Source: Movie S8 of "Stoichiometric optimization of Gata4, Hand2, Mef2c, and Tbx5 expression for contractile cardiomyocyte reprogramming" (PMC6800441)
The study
The authors use retroviruses to make mouse embryonic fibroblasts express the cardiac transcription factors Gata4 (G), Hand2 (H), Mef2c (M) and Tbx5 (T). All four genes sit on one vector, joined by 2A peptides; changing their order changes the relative protein levels. The authors compare the different orders, a three-factor vector (M-G-T) and separate viruses for each factor, and test how far cells take on heart muscle features.

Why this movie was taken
It is one of two example fields for the M-G-T-H vector in a set comparing three vectors at the same stage. The cells are wild-type mouse embryonic fibroblasts, 18 days after transduction, cultured in cardiac induction medium with two TGF-beta inhibitors. It is a single greyscale transmitted-light view (it looks like phase contrast; the method is not stated) through a 20X objective, with no fluorescent marker. Frame interval, duration and scale are not given; many frames in the file are repeats.

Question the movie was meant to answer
Do any cells in this field show contractile activity at this stage, and if so, where and in what pattern?

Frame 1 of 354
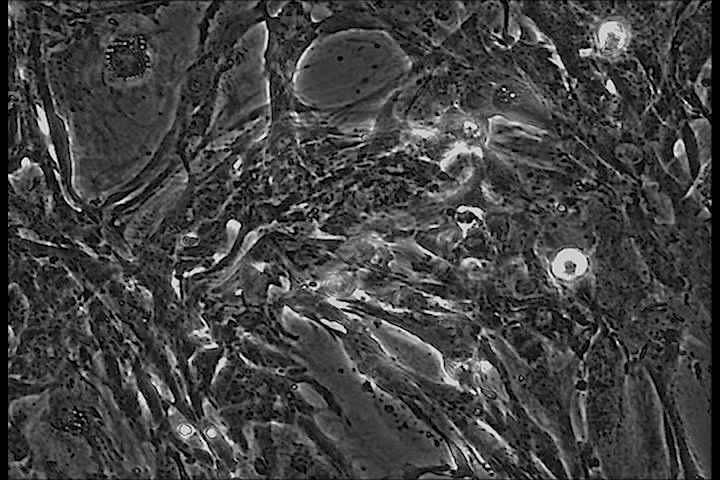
This culture is a crowded layer of mouse embryonic fibroblasts that were given Gata4, Hand2, Mef2c and Tbx5 from one vector 18 days ago. In work on this kind of reprogramming, these factors bind cardiac enhancers together and switch on sarcomere, ion-channel and calcium-handling genes, while TGF-beta inhibitors hold back the competing fibrotic, myofibroblast programme. Only a minority of cells usually gets far. A beating cell needs the whole chain: membrane depolarisation, calcium release, and myosin pulling on actin in sarcomeres anchored well enough to shorten the cell. Gene order matters because it sets the protein ratios, and the movie tests whether this vector yields that working end point.

The layer is dense and uneven now. Elongated cells lie in aligned, overlapping bundles, and the central strands converge on a thicker, brighter region, where a contracting cell could tug its neighbours. Smooth, sharply bordered areas between them are either very thinly spread cells or gaps in the layer; the one with a granular patch, probably around a nucleus, favours a spread cell. A few rounded, refractile cells are probably detaching or dying. Phase contrast shows no sarcomeres here, and a single frame cannot reveal beating: that needs repeated, reversible shortening.

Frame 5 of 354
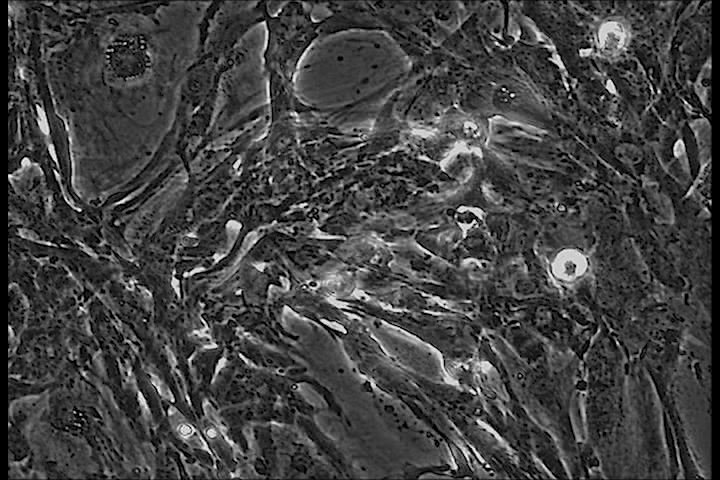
Cells in the centre of the layer make a first small movement. The tapered cell beside the ringed, rounded granular cell shifts along its own length, toward that granular cell, by about 2% of the large refractile cell's diameter. The granular cell and the large refractile cell move by roughly half as much, and some bundles below them shift too. The broad spread cell on the far side and the refractile cell at the outer edge stay still, so this is local tissue movement rather than stage drift.

Movement along the cell's own axis is what shortening or release in aligned actomyosin should produce, passed on to attached neighbours. It has not yet reversed or repeated, so it cannot be called a beat. Non-muscle actomyosin in ordinary fibroblasts could also shift a strand, though usually more slowly and without rhythm. The file holds each recorded image for two to four frames, so this interval contains only two different images and cannot show a waveform.

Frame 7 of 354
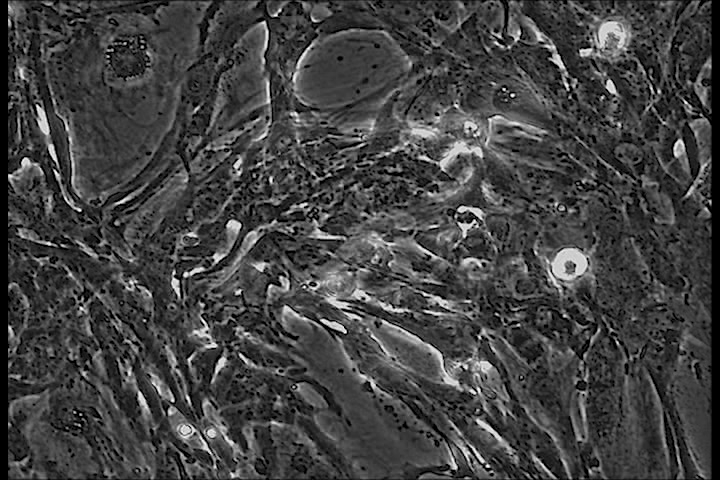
The central movement now reverses, which makes a contraction cycle more likely. The tapered cell slides back along its length almost to where it started, and the ringed granular cell and the large refractile cell return as well. In the strands between the granular layer and the tapered cell, the two ends draw slightly toward each other, so a cell between them is probably shortening. The far spread cell and the outer refractile cell stay still.

Out and back within two new images suits a brief calcium rise acting on sarcomeres, then calcium removal and elastic recoil by attached matrix and cells. Steady traction by non-muscle actomyosin would more likely hold the strands in one position. The tapered cell and the strands above it need not share a cause: one may release while the other shortens. One cycle shows reversibility, not rhythm.

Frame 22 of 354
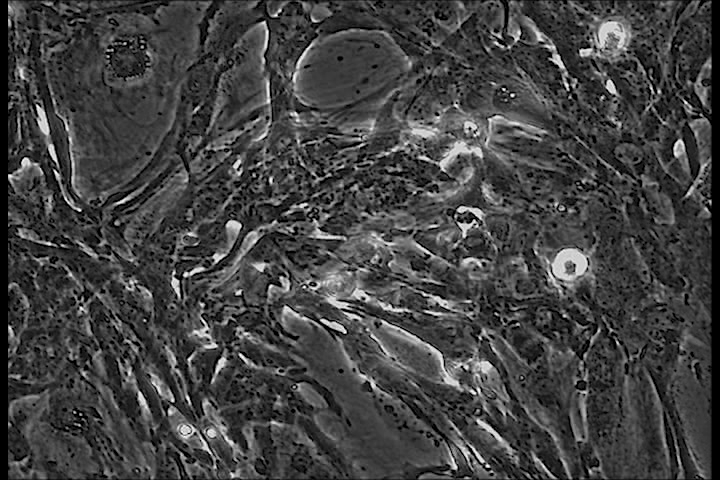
Contraction now recurs at several places in the layer. In the strands between the granular layer and the tapered cell, the two ends draw together, spread apart and draw together again, closest near frames 7, 14 and 22. Opposite movement of the ends shows real local shortening, by about 2% of the distance between them, rather than a piece of tissue being carried along. The tapered cell swings back and forth along its own axis in the same interval. Strands beside the bent bright process on the far side of the junction also move to and fro, most widely around frames 11 to 14. The outer spread cell stays still.

Repeated shortening and lengthening is hard to explain by steady fibroblast traction. It fits cells that fire by themselves, release calcium and shorten sarcomeres, then relax, with attached neighbours pulled passively. Each shortening is probably small because stiff, non-beating cells resist it. No calcium or sarcomere signal is shown, so that chain is inferred.

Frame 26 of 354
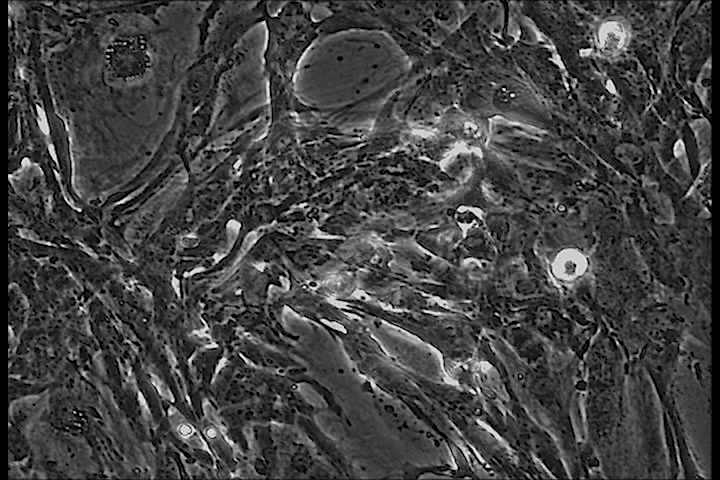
The upper central strands relax. Their ends, drawn together at frame 22, move apart again by frame 26, while the tapered cell slides by nearly 3% of the large refractile cell's diameter in the opposite sense to its last step, away from the ringed granular cell. The strands beside the bent bright process move as well. The large refractile cell and the outer spread cells barely shift.

Lengthening straight after shortening is what relaxation should look like: calcium is taken back into stores, cross-bridges detach, and the stretched matrix and neighbours pull the cell out again. The strong change in the strands with little effect on the large refractile cell suggests that force fades over a few cell widths, as expected when attached fibroblasts absorb it. The bundles do not all lengthen together, so the layer is not contracting as one sheet.

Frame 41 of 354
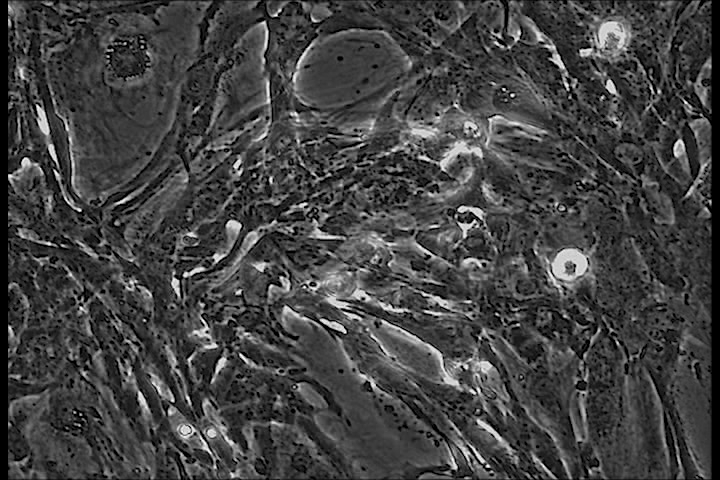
Beating continues through this interval. The tapered cell reverses direction along its axis at every new image, with strokes that become gradually smaller. The ringed granular cell beside it also alternates, mostly moving the opposite way, so the distance between the two opens and closes. The upper central strands draw together near frame 29, then change little until they lengthen by frame 41. The large refractile cell makes a clear there-and-back movement around frame 35.

Neighbours that alternate in opposite directions are either being pulled from between or contracting in turn; without a calcium signal these cannot be told apart. The uneven activity, with the strands pausing while the tapered cell carries on, argues against one driver for the whole area. With about one image per half cycle, smaller strokes may also mean that images are catching the cycle closer to its midpoint, rather than a weaker beat.

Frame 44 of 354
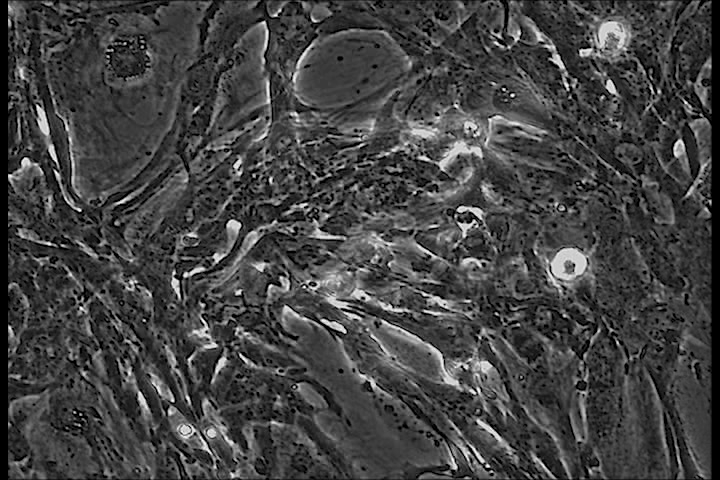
A contraction now spreads more widely through the centre than the earlier ones. The ends of the upper central strands draw together, the large refractile cell shifts toward the strands by about 2% of its diameter, and the tapered cell and ringed granular cell move too. The paired rounded cells in the lower bundles and the refractile cell at the outer edge stay put, so this is tissue movement rather than stage drift. The combed edges at frame 43 come from two successive images being mixed in one video frame; they mark that the cells moved between images, not how long the contraction took.

The rounded refractile cell has no visible process pulling on its surroundings, so it is probably cargo on contracting neighbours. Its large movement while the strands shorten suggests force transmitted through cell contacts and matrix. Several cells may have happened to shorten at once, or one stronger beat may have pulled them all.

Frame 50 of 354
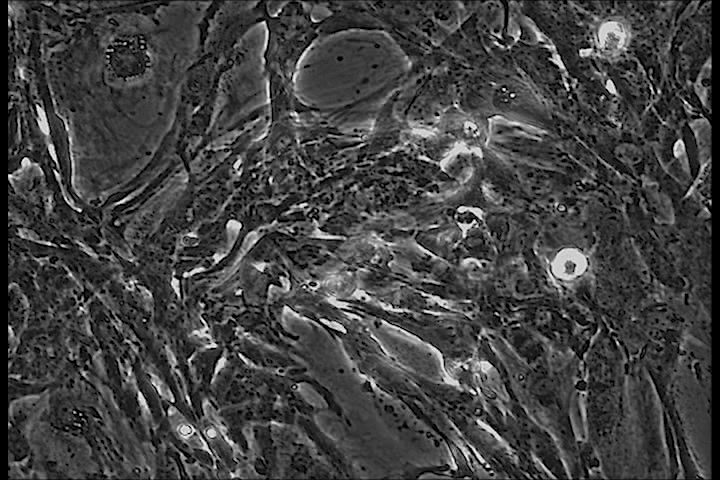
The broad pull releases at once and a second shortening follows within this interval. By frame 46 the ends of the upper central strands have moved apart and the large refractile cell has swung back past its middle position. By frame 50 the strands draw together again, and the refractile cell shifts toward them a second time, less far than before. The tapered cell also reverses at each new image.

Release and a new pull in successive images is rhythmic behaviour. It fits cells that clear calcium quickly and soon depolarise again, with matrix and neighbours acting as springs that restore length between beats. Sustained non-muscle actomyosin traction would have kept the refractile cell drawn in. The second, smaller pull shows that beat size, or the moment at which the image catches it, varies; with so few images per cycle the two cannot be separated.

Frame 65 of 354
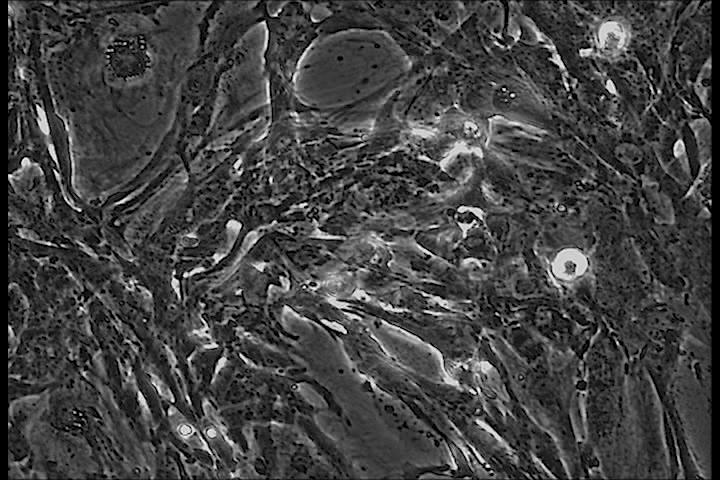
The tapered cell keeps beating while parts of the strands above it fall nearly still. It slides back and forth along its axis at every new image, with its largest strokes around frames 52 to 61. The strands nearest to it hardly move sideways between frames 52 and 65, although the longer upper strands draw together once near frame 59 and lengthen again. The strands beside the bent bright process make one marked excursion around frame 56 and come back.

Cells in contact that differ in timing in this way probably have separate pacemakers. Mechanical pulling links them, but electrical coupling through gap junctions seems too weak, or too patchy, to bring them into step. That would suit a layer where beating cells are separated by incompletely reprogrammed fibroblasts; in related work most fibroblasts that received all four factors still failed to build contractile structures (PMC6482135). The coupling itself is not visible here.

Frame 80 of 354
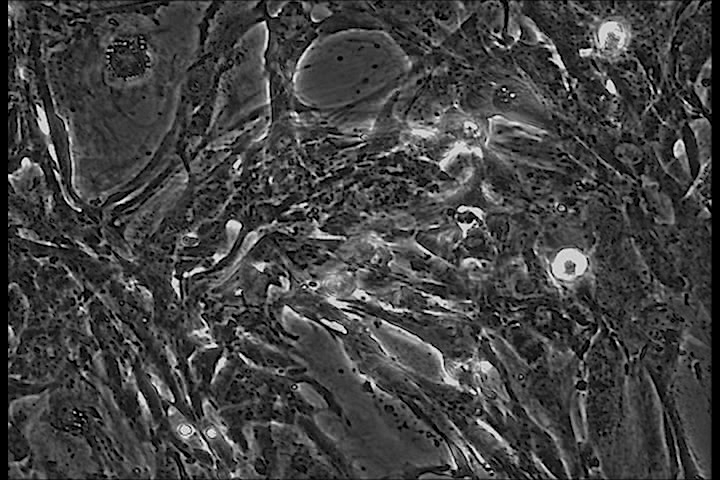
The tapered cell's movement fades, while its neighbours carry on. It shifts very little between frames 67 and 76. The ringed granular cell keeps alternating at every new image, and the small bright bodies beside it jump one way and back around frames 65 to 71. The ends of the upper central strands draw together near frame 67 and, more weakly, near frame 76. The combed edges at frame 73 again mix two successive images and do not mark a separate twitch.

A cell that quietens while the cell next to it keeps moving supports independent rhythms rather than one driver. The tapered cell may be beating more weakly, or images may now be catching it at nearly the same point in each cycle, which happens when the beat is close to half the imaging rate. The second is likely because its earlier strokes also faded gradually rather than stopping. Continued movement of the granular cell shows that it is not simply carried by the tapered cell.

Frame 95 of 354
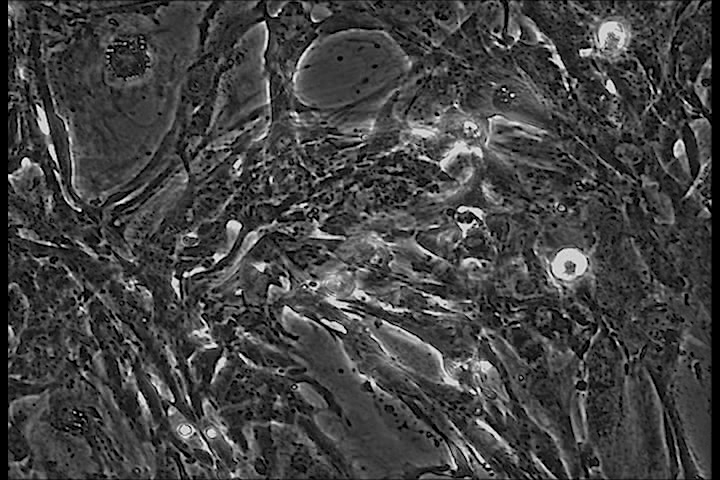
The tapered cell now makes its largest strokes so far. Its bright edge slides along the cell's own axis and back at every new image, reaching about 4% of the large refractile cell's diameter between frames 89 and 91 and almost as much by frame 95. The ringed granular cell beside it moves much less until the end. The strands above shorten modestly near frames 82 and 91, and the outer spread cell stays still.

The return of strong strokes after the faint ones, with their alternation now in the opposite step, is what a steady rhythm close to half the imaging rate would look like. The cell therefore probably beat throughout, although a truly stronger beat is also possible. Large movement along the cell axis with small movement of its neighbours places the source in or directly under the tapered cell. Sarcomeres lined up along its length would pull in just this direction, but they are not resolved.

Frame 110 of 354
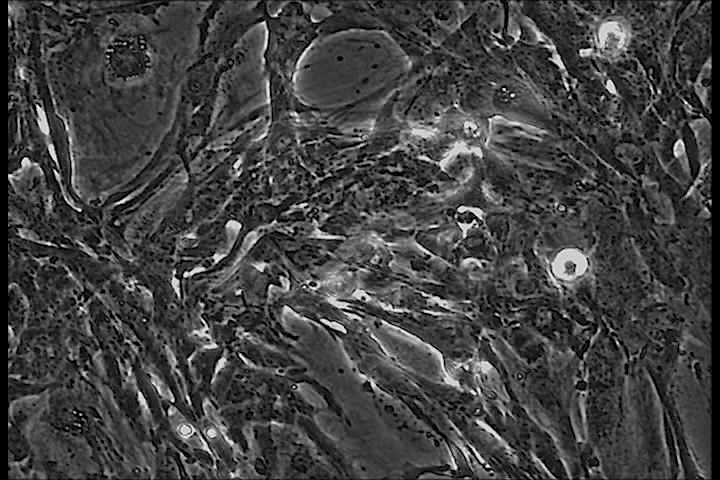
The main contraction now lies in the upper central strands. Their ends draw together near frame 101, move apart by frame 104 and draw together again by frame 106, among their largest changes so far. The tapered cell's strokes become smaller over the same time. The bundles on the far lower side, beyond the large spread cells, shift most around frames 97 to 101, before the strands reach their strongest movement. The large refractile cell shifts only slightly.

Strong activity that passes from one place to another without a shared moment looks like several cells or small groups, each with its own rhythm, rather than a wave spreading from one pacemaker. Opposite movement of the strand ends again shows active shortening between them. The combed edges at frame 103 mix the images on either side of one relaxation, so the even spacing of such frames belongs to the video conversion and says nothing about beating rate.

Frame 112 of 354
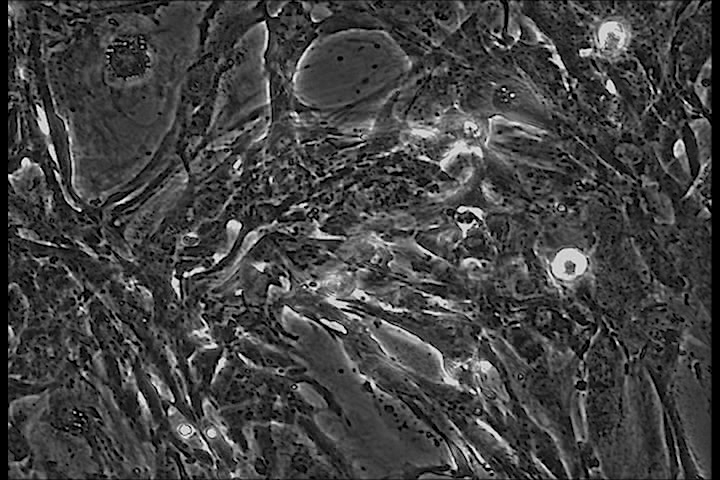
Cells in the centre shift again, in different directions. The tapered cell slides along its length away from the ringed granular cell, which moves the other way, while the large refractile cell moves toward the tapered cell. The strands beside the bent bright process make one of their larger shifts. The upper central strands barely change length, and the outer spread and refractile cells hold still, so a general shift or focus change cannot account for this.

The tapered cell and the refractile cell approach each other, so tissue between them may be shortening, while the gap to the granular cell is pulled open. The two have tended to move in opposite directions through the earlier intervals, which suits a contractile element joining them. The granular cell may be recoiling or contracting on its own. One step cannot separate contraction at one point from relaxation at another.

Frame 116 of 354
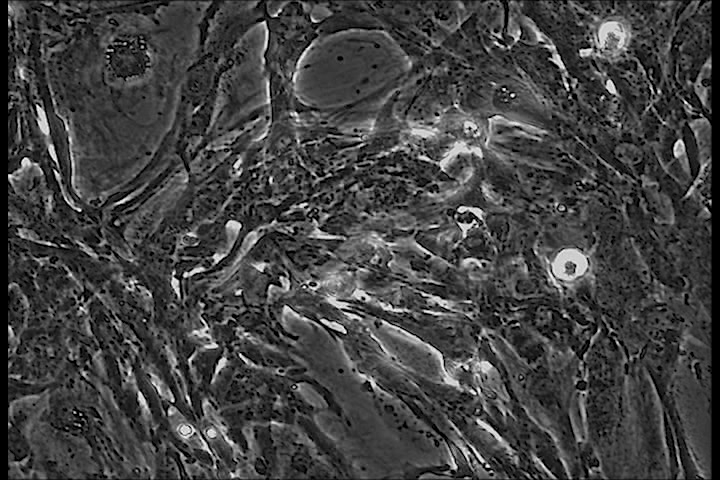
The shifts of the last step reverse. The tapered cell slides back toward the ringed granular cell, the granular cell returns part of the way, and the large refractile cell moves away from the strands to slightly beyond its earlier position. The ends of the upper central strands draw together at the same time. The outer spread cell stays still.

This reversal turns the previous step into another out-and-back cycle, as expected from brief contraction and relaxation rather than lasting fibroblast traction. The opposite movements of the tapered and refractile cells reverse together, which supports a mechanical link between them, probably through the cells and matrix in between. While that region lengthens, the upper strands shorten, so the sites are out of step here too. Which of the two positions is the relaxed one remains unresolved for the tapered cell.

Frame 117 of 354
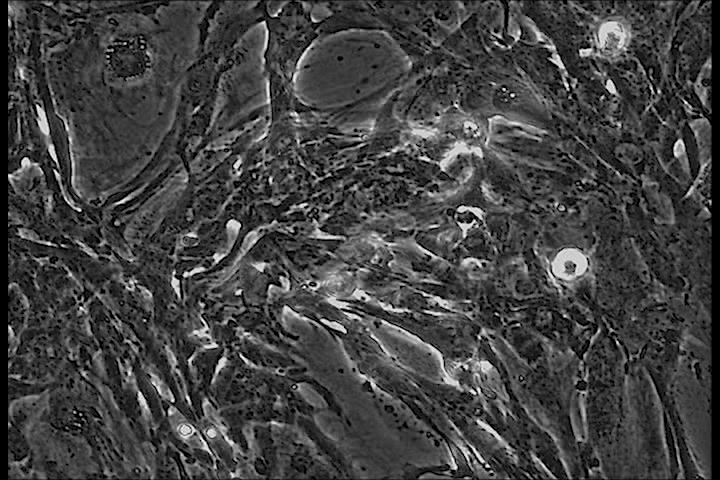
The culture itself gives no new information in this step, because the recording has started again. The image is identical to the opening one, so every cell returns at once to its first position. The slightly different placing of the tapered cell, the strands and the large refractile cell is therefore a cut in the file, neither a contraction nor a relaxation, and it cannot count as a return to rest.

The observed biology ends with the tapered cell, the upper central strands and the strands beside the bent process still moving, so beating lasted through the whole recorded stretch with no sign of stopping. Anything seen from here onward repeats the same beats and adds no independent evidence for rhythm.

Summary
In this reprogramming approach, Gata4, Hand2, Mef2c and Tbx5 switch on cardiac genes in fibroblasts. A beating cell must also couple depolarisation and calcium release to organised sarcomeres. At day 18 cells in the centre of this layer moved back and forth from the first new image to the last. A tapered cell slid along its own axis by up to about 4% of the large refractile cell's diameter. In the strands above it the ends repeatedly drew together and moved apart, by about 2% of their spacing, which is direct evidence of local shortening. Strands beside the bent bright process and bundles on the far lower side moved as well. The broad spread cell on the far side and the outer refractile cell stayed still. The recording restarts at frame 117, so the file is one short clip of about 116 frames shown three times.

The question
Yes. Several places in the centre and lower part of the field contract repeatedly and reversibly. The ends of the upper strands draw together near frames 7, 14, 22, 29, 44, 50, 59, 67, 82, 91, 101 and 106. The tapered cell alternates at nearly every new image, with its largest strokes at frames 86 to 95. The pattern is of separate, local beats out of step with each other, with no wave or layer-wide beat. The fitted cycle was about 2.1 new images for the tapered cell and about 2.5 for the strands; each new image occupies about three frames. This is so close to the sampling limit that a faster beat could look the same, and no time scale is given, so the true rate and waveform are unknown. The combed frames, spaced 15 apart, come from video conversion and do not mark beats.

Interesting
First, touching cells seem to keep different rhythms: the tapered cell and the strands above it show no shared timing. Weak or patchy gap-junction coupling through incompletely reprogrammed fibroblasts is a likely reason (moderate confidence in separate rhythms, low in the cause). Fast calcium imaging followed by connexin 43 and sarcomeric actinin staining of the same field would test it.

Second, the large refractile cell tends to move opposite to the tapered cell, so the tissue between them is stretched and released, and the rounded cell is probably passive cargo (moderate confidence). Traction-force microscopy or a sarcomere reporter would locate the source. A calcium-channel blocker would help separate beating from fibroblast traction.

Third, shortening is only a few per cent, perhaps because attached, non-beating cells and matrix hold the beating cells nearly isometric (low confidence). Softer substrates would test this, and uncompressed, time-stamped high-speed imaging would show the true waveform and rate.

